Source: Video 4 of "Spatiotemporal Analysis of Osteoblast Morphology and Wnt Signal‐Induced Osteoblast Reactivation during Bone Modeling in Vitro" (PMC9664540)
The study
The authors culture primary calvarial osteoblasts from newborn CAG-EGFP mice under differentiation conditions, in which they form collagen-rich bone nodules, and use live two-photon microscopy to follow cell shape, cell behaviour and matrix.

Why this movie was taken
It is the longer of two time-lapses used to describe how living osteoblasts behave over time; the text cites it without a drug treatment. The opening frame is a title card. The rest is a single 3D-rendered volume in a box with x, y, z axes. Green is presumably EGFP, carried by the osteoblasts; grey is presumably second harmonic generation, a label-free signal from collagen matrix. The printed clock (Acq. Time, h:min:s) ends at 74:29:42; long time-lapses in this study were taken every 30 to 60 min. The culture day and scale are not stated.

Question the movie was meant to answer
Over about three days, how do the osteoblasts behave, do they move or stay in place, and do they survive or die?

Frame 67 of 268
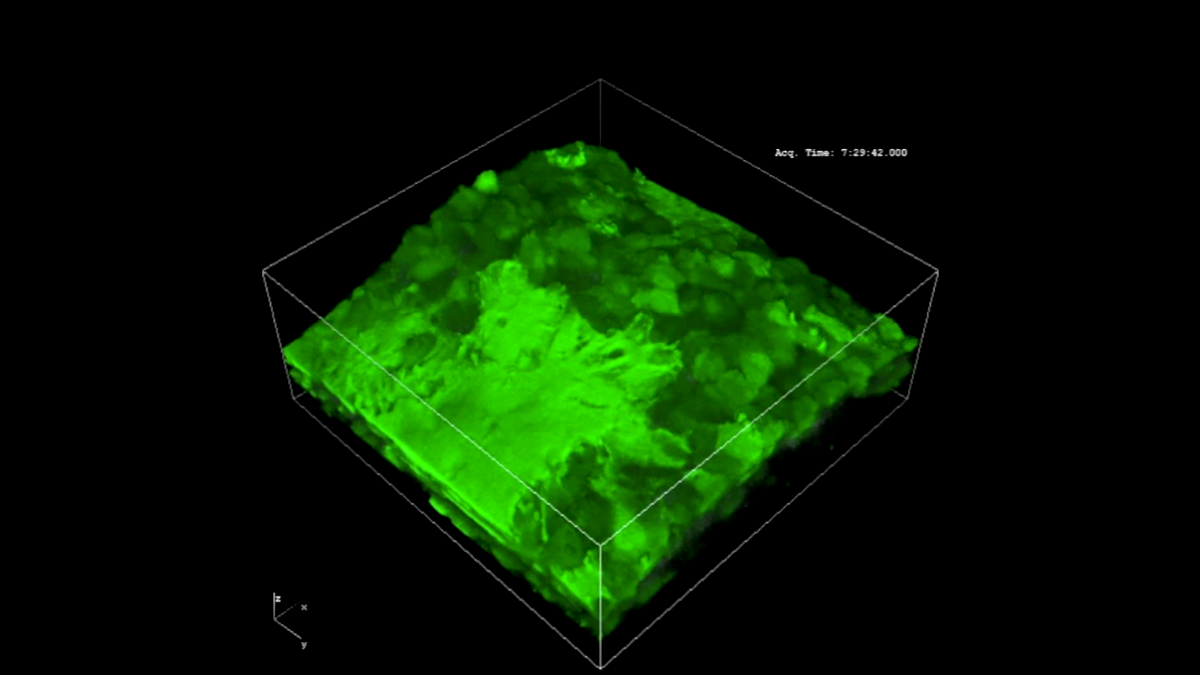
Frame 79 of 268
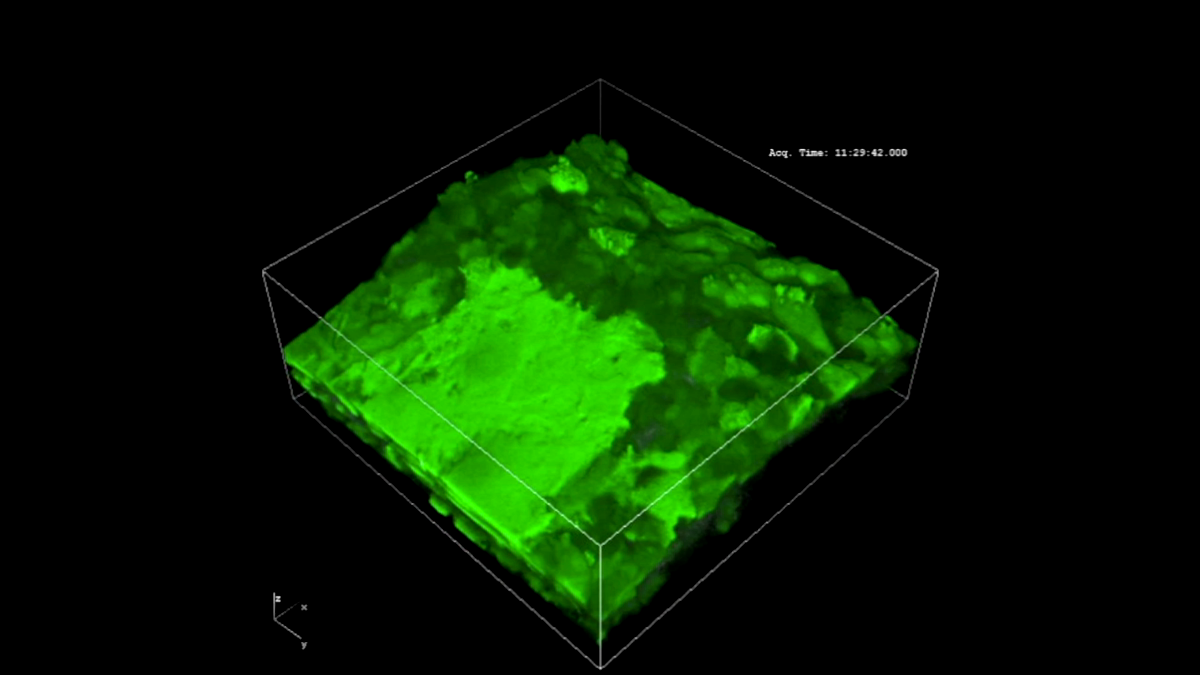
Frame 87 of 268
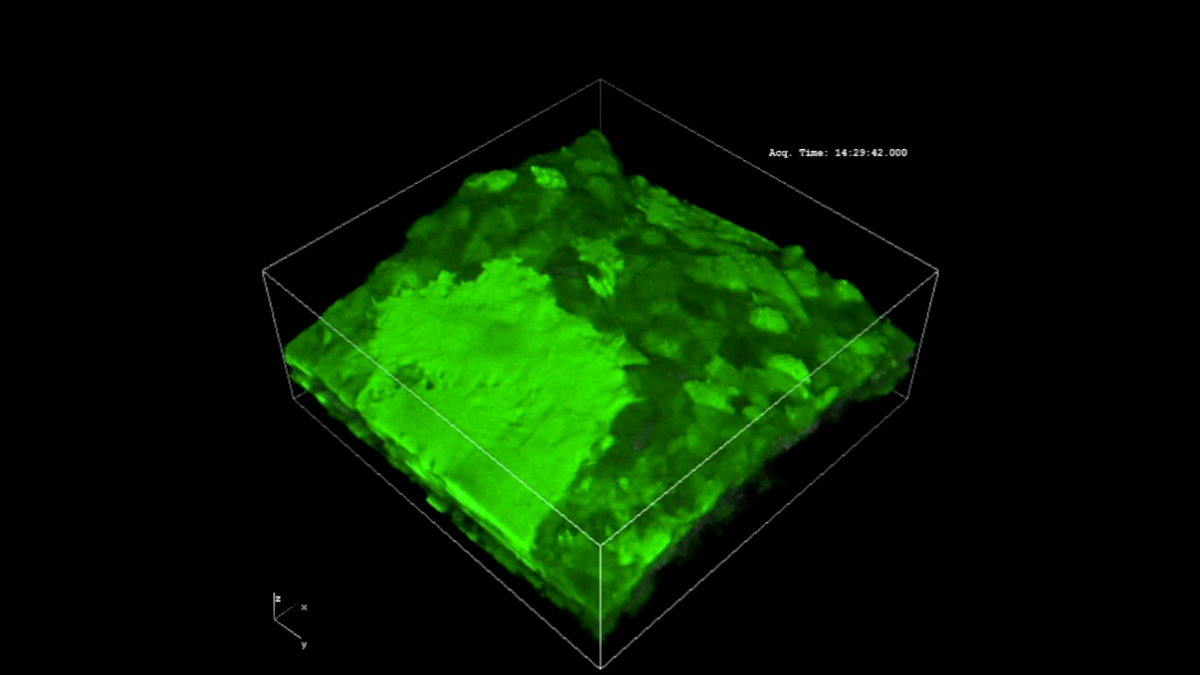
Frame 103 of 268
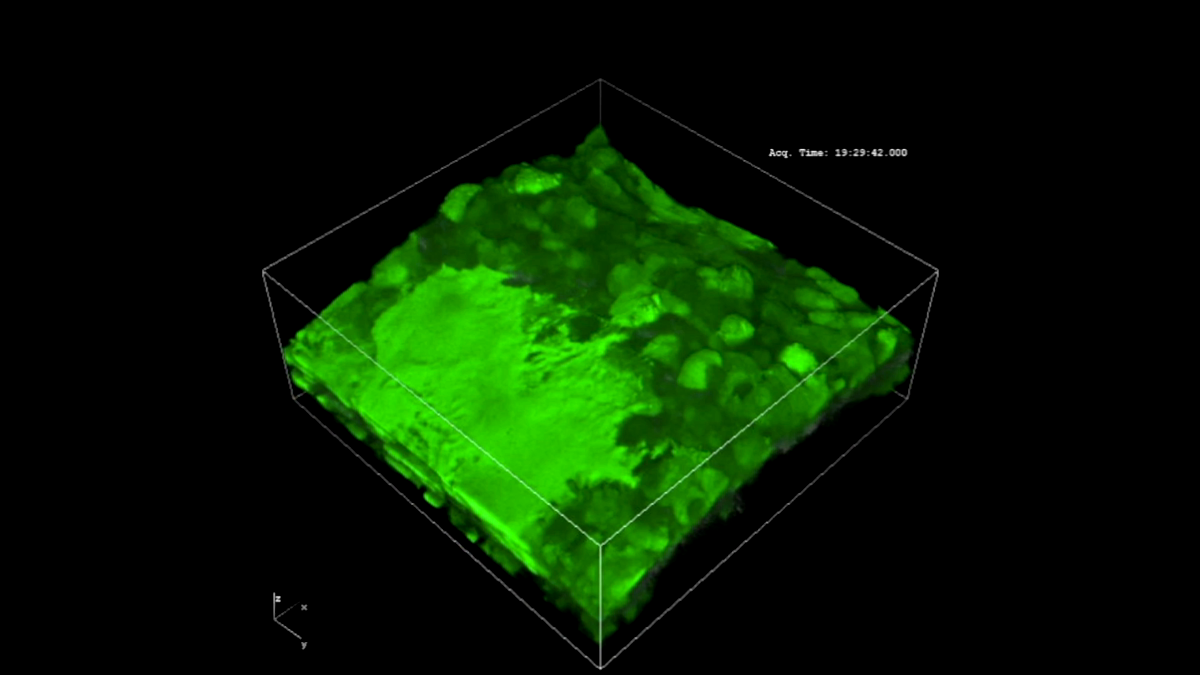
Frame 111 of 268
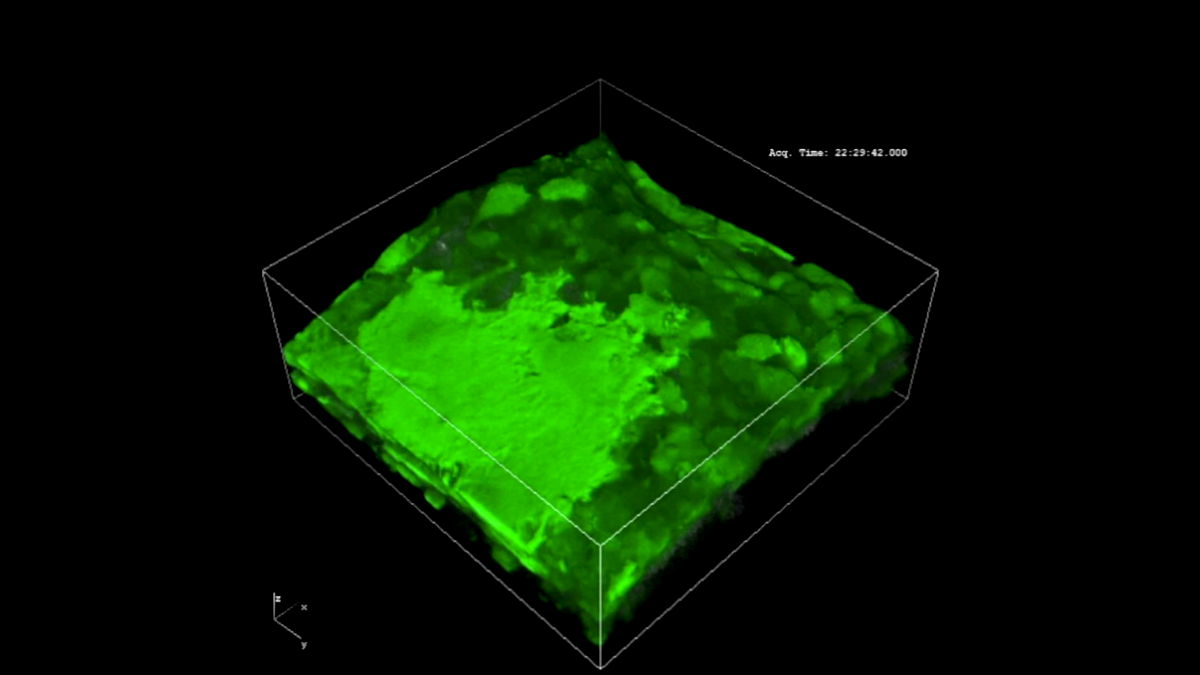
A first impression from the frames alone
Smooth-rimmed, roughly cell-sized openings repeatedly form in the sheet and heal within hours. Seen: a dark, smooth round cap in the notch at 5.5 h, round-ended notches at 28.5 h and 40.5 h, an arc-bounded opening at 46.5-48.5 h, and two rounded openings at 56.5 h, each with dimmer cells inside. Most are gone within one to a few hours. Rims are often smooth and concave rather than ragged. Inference: a taut thin layer may open like a dewetting film and then reseal by lamellipodia, or domed cells below may push through it. Openings between cells and openings through one cell are both possible. In endothelial cells, loss of contractility is known to let transcellular tunnels open and close; nothing here shows that mechanism. The openings could give buried cells periodic access to the medium.

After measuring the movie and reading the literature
Gaps in osteoblast sheet mostly involve moving edges
Rounded windows really do appear in the bright top layer of this one bone-cell culture, and in five of eight examples examined closely they are gaps at moving or overlapping layer edges, with no direct evidence that an intact layer bursts open and heals.

What could not be tested comes first. This is a single rendered view of one culture, sampled hourly, without junction labels or optical sections. I did not track openings as independent events. Mechanism, tension and the first minutes of any opening are therefore untested.

The movie shows a bright, flat layer spreading over dimmer, rounder osteoblasts on a bone nodule. The first reader saw smooth, roughly cell-sized openings form and heal, and suggested a taut film that ruptures and reseals.

The openings are there. I viewed all 75 timepoints. A detector finds 75 untracked openings in 45 of 73 timepoints and recovers 35 of 35 painted test holes; counts change little with threshold, and image jitter is well below a pixel. Median area is 529 px2, within the range of isolated domed cells.

Their origin is better read case by case than from totals. Of eight sites enlarged, five are visibly edge or overlap gaps. At 40.5 h ovals lie between fingers whose tips join. At 39.5 h a corridor between two patches closes at one end. At 23.5 h a gap beside a neighbouring cell later opens outward. At 28.5 h a retracting margin leaves a tether. At 44.5-48.5 h a wedge follows the arc edge of one layer over another. Two are equivocal, and one is cut off by the volume edge.

The totals lean the same way but weakly. 70 of 75 detections adjoin pixels uncovered an hour earlier, against 58% of random placements. An opening that merely persists also scores this way, and only 31% touched the sheet's outside an hour before. Against my reading, 13 of 75 were at least 70% covered the previous hour, including the 5.5 h window, which was 92% covered again an hour later. One clean round hole, at 33.5-34.5 h, had no adjacent earlier gap; it appears at the seam of a bright and a dimmer cell.

Healing is partial: about 24 of 75 detections were at least 70% covered at the next hour, 9 over 90%.

Video 6 shows one rounded window over a dome, Video 5 only faint patches, and Video 3 has no such sheet.

The source paper uses this movie for motility and low apoptosis and mentions no openings; Fig. 4 plots speed and bleb polarity. The nearest paper opened shows gaps between endothelial cells opened by retraction and closed by lamellipodia. What is left as new is small: similar gaps in one untreated osteoblast culture. Dewetting, tunnels through one cell and periodic access to the medium are unsupported and untested, not excluded.

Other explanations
1) Opening of a covered area between cells, then closure (about 15%). For: 13/75 detections >=70% covered before; 5.5 h is 72% covered before and 92% covered after; clean hole at 33.5-34.5 h. Against: 5.5 h adjoins the bay of 4.5 h, and the 33.5 h hole sits at the visual seam of a bright and a dimmer flat cell. Needs tracking at minutes: not possible here.
2) Transcellular, dewetting-type tunnel (about 3%). For: smooth concave rims. Against: no opening can be placed inside one cell. Untested, not refuted.
3) Domed cells pushing through (about 7%, contributor). For: round dim cap at 5.5 h, Video 6 window. Against: finger-bounded ovals and wedges show no single dome. Needs sections.
4) Render or local-thinning artefact (about 10% overall; likelier for faint ovals at 55.5 h and ragged left area). For: one compressed view, no raw sections. Against, for clear cases: sharp rims, dark interiors, threshold robustness, low jitter.
5) Access of buried cells to medium: cannot be tested, no uptake or permeability signal.

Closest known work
Nearest, PMC4320108 (opened): gaps between endothelial cells open as cells retract and local lamellipodia close them. Same: transient gaps in a flat layer refilled by its cells. Differs: thrombin, minutes, actin label, endothelium. Left as new: only that gap-like openings appear in one hourly movie of untreated osteoblasts over a nodule.
PMC13469578 (opened): simulated spontaneous holes in epithelial monolayers that close or persist; citing MDCK work.
PMC8185649 (opened) and PMC5490010 (opened): endothelial transcellular tunnels, their sealing and their actomyosin rim; different process.
PMC10982105 (opened): two-photon in vitro bone remodelling with flat osteoblasts covering surfaces; no gap dynamics in passages read.
PMC6759523 (not opened; abstract): osteoblast motility and collagen.
Six searches found no report of transient gaps in a flat osteoblast layer; the search covers titles and abstracts of open papers only.

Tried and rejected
A first, loose segmentation gave 228 objects, largely texture or the box line; replaced by the stricter detector. Five detections without an adjacent gap were inspected as true openings: four ragged, one clean. Drift rejected as cause. The 70/75 adjacency result was demoted from proof of origin because it cannot separate a persisting opening from a new one. Repetition sought in Videos 3, 5, 6: one weak match.

